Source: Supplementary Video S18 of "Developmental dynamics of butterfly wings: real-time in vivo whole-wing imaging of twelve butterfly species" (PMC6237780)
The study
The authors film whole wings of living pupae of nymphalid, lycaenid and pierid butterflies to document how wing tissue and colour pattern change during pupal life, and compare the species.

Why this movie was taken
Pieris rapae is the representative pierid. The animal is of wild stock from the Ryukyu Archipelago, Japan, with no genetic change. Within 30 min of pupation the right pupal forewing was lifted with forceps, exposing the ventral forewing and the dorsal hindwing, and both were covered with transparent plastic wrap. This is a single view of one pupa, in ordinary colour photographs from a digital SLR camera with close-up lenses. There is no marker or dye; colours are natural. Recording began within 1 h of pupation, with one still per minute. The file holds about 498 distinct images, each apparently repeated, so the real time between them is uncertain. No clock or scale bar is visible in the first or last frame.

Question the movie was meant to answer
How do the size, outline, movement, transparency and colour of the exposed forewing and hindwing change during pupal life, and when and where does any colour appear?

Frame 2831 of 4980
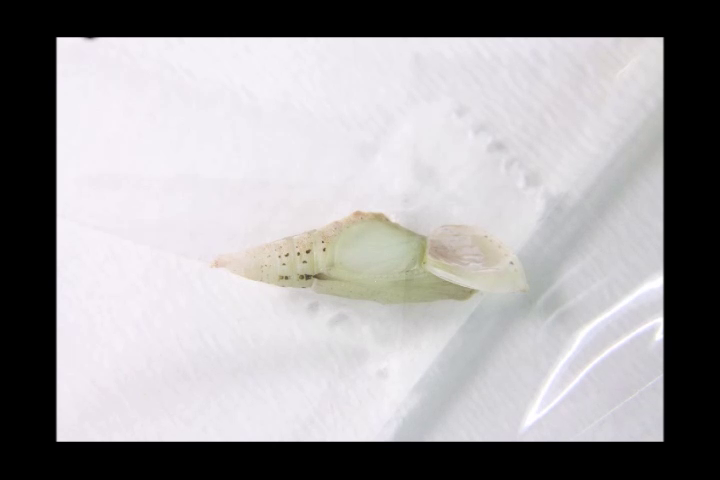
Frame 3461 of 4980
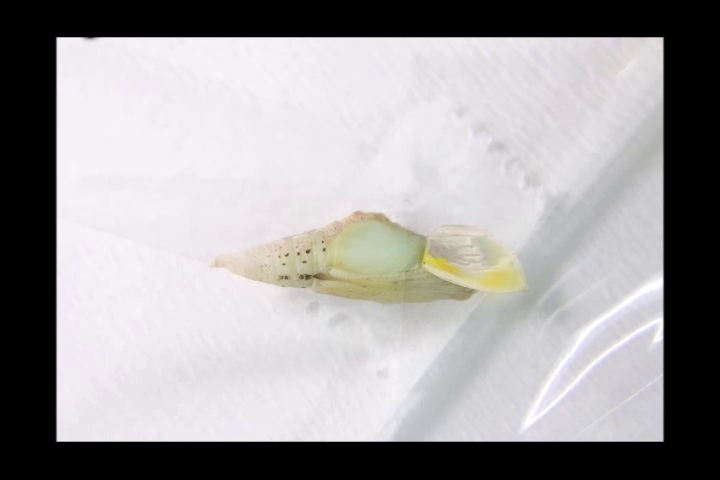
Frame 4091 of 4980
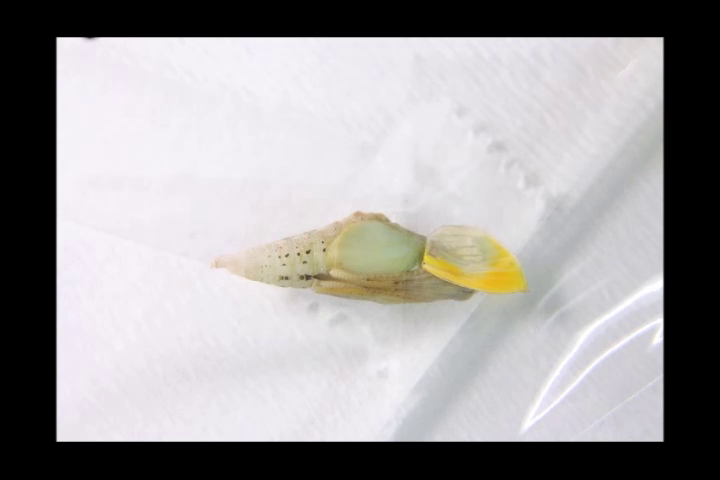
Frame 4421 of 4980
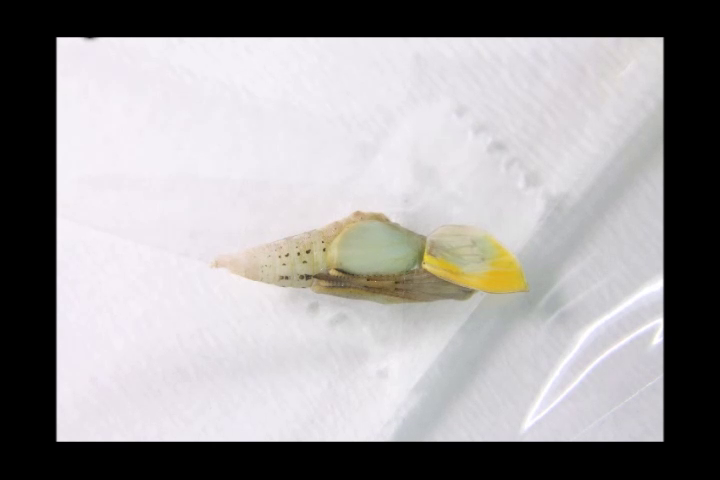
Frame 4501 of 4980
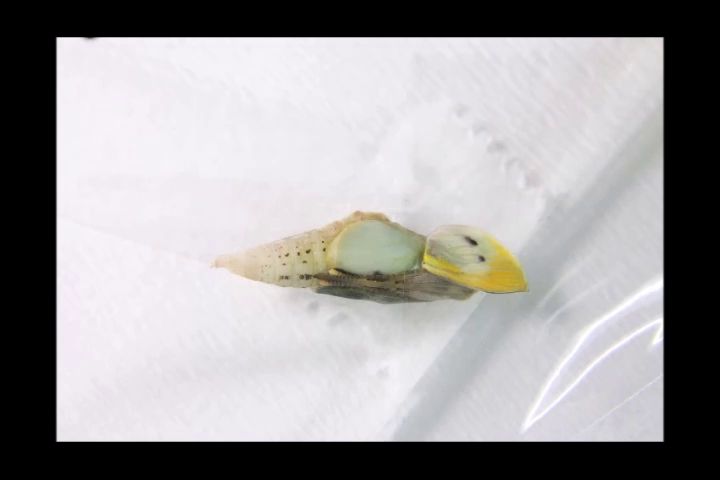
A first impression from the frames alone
Forewing yellow starts at two separate sites, joins, then spreads up the outer margin and stops before melanin. Yellow is first clear at the basal leading edge (2831-2983). A separate patch then appears near the tip (about 3125-3267), with a paler gap between them. The two join by about 3693, the outer margin follows, and the extent holds from about 4091. No black spot is visible until after 4421. Staggered onset within one colour field suggests that pterin synthesis or scale maturation is timed by region rather than switched on together. Pterin is assumed from pierid biology, not shown here.

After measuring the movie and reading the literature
Yellow starts in two patches, already in paper
In a living cabbage white pupa, the yellow on the underside of the forewing starts as two separate patches, near the base and near the tip, that join before any black spot forms; the source paper already draws this two-patch start in a diagram, and the order in which the patches start is not confirmed in its second pupa.

The underside of the cabbage white forewing ends with a yellow tip and a yellow streak at the base of its leading edge. In the one lifted wing filmed, these begin apart. Yellowness first rises in the basal streak (10% of its own rise at frame 2827), then near the tip (3070), then in the stretch between (3133), and last on the outer margin (3385). At a fixed threshold there is one patch at 2980, two at 3124-3268 and one field at 3340, earlier than the reader said. The gap is truly late in this wing: scaled to its own maximum it lags the tip by 126 frames at half rise, and chroma agrees. The field is fullest near 4087, and black spots begin at about 4411-4429. Background colour is flat. One measurement weakens the basal onset: lightness there rises 5 units over the same period, though under 1 at the tip.

The order fails to repeat. The only other pupa, S19, is unlifted and seen through green cuticle. By hue it shows two stronger areas with a weaker gap, and on every measure its margin yellows after the tip. But base-before-tip is not confirmed: hue gives +60 frames at 10% with an interval touching zero, and yellowness and chroma put the tip first by 110-600 frames. So the layout recurs in 1 of 1 unlifted pupa, weakly, and the basal lead in 0 of 1. Lifting and exposure may cause the lag; a replicate lifted wing would be needed. Lycaena phlaeas (S15) orange also starts in separate streaks that join.

Regional timing is the simplest account of two centres with a late zone between them in S18. Whether synthesis or scale maturation sets it, and whether the pigment is pterin, is untested.

It is not new. On recheck I opened Fig. 12: its Pieris rapae row draws yellow emerging as two separate patches, then expanding and joining, with a side band, before black. The blocks carry no anatomical labels and probably describe the dorsal wing, so matching them to tip and base is my inference, but the sequence is the same. The text adds that marginal yellow precedes black spots, and Fig. 10a arrows the wing base at panel 6001. The supplement holds titles only. Beyond the paper there remain measured onset times on the ventral face and a possible basal lead, which rests on one operated wing. The deciding test is several lifted and unlifted wings of known age, with ventral scales from both sites assayed for pigment when only the base looks yellow.

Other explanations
1. The forewing lift delays the exposed tip and margin. For: base-first lag not reproduced in the unlifted S19. Against: a plain hinge-to-tip delay gives one gradient, not a second early centre at the tip with a late gap. About 45% as contributor to the lag, under 10% for the two sites.
2. One switch, different final amounts. For: near-equal hue half-rise times in S19 and a paler gap there. Against in S18: own-maximum half-rise differs by 270 frames between base and tip. About 15%.
3. Optics: whitening or moving tissue edges unmask colour. For: edges move at 2836-2980 and L* at the base rises 5 units around onset. Against: tip L* rises under 1 unit while b* rises from 8.1 to 32.5; the margin whitens by 3160 but yellows at 3385, so whitening does not itself produce yellow. About 10%, mostly for the base.
4. Haemolymph or fat body colour at the base. For: hinge b* is 25.6 early. Against: the streak persists as a fixed pattern and the hinge rises only at about 3394. About 5%.
5. Camera drift or compression: background flat in S18; 16-pixel blocks limit S19. About 3% for S18.

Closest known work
PMC6237780 (source, opened; nearest): Fig. 12 draws two yellow patches that expand and join before black in P. rapae, and red islands that merge in J. orithya. Same phenomenon. Left over here: timing measured on the ventral face of one wing.
PMC3931798 (opened): J. orithya hindwing; black deposited first in patches at element centres, then expanding. Same logic, other pigment and family.
PMC9164424 (opened): P. canidia, Dll and Sal needed for melanic pattern and to repress pterin granules. Scale fate, not time of yellow onset.
PMC3610209 (opened): Sal and pierid melanic elements; no yellow time course in the passages read.
PMC11121863 (opened): pteridine review; the passage returned had no regional timing.
PMC8320941 (not opened): Zizeeria maha time-lapse.
Eight searches gave no other regional yellow schedule in Pieris; older non-open pterin literature not checked.

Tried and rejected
- Gap only paler, not later: rejected for S18 (own-maximum times); not settled in S19.
- Single base-to-tip sweep: rejected for S18 by the second minimum at the tip.
- My earlier claim that lightness is constant at base and tip: wrong for the base (+5 L*).
- My earlier claim that S19 base leads tip by about 60 frames: holds only for early hue, interval touches zero; b* and chroma reverse it.
- My earlier verdict 'not stated or plotted' in the paper: wrong, Fig. 12 plots it. My search count of ten was also wrong; it is eight.
- Hindwing edge yellow also rises, to b* 31-37 by 3691-3835 at two of three points, so yellowing is not only a forewing or lift effect.
- Lycaena phlaeas S15: orange starts as a leading-edge streak (906 px at 4001), an upper patch (553 px at 4151), merged by 4251; mottled cuticle, supportive only.
- Side note, untested: L* over ventral yellow dips from about 74 to 67 at the tip between 4420 and 4600, then recovers, as expected if dark dorsal scales show through. Yellow seen in S19 could likewise be ventral, which would bear on the paper's overpainting claim.

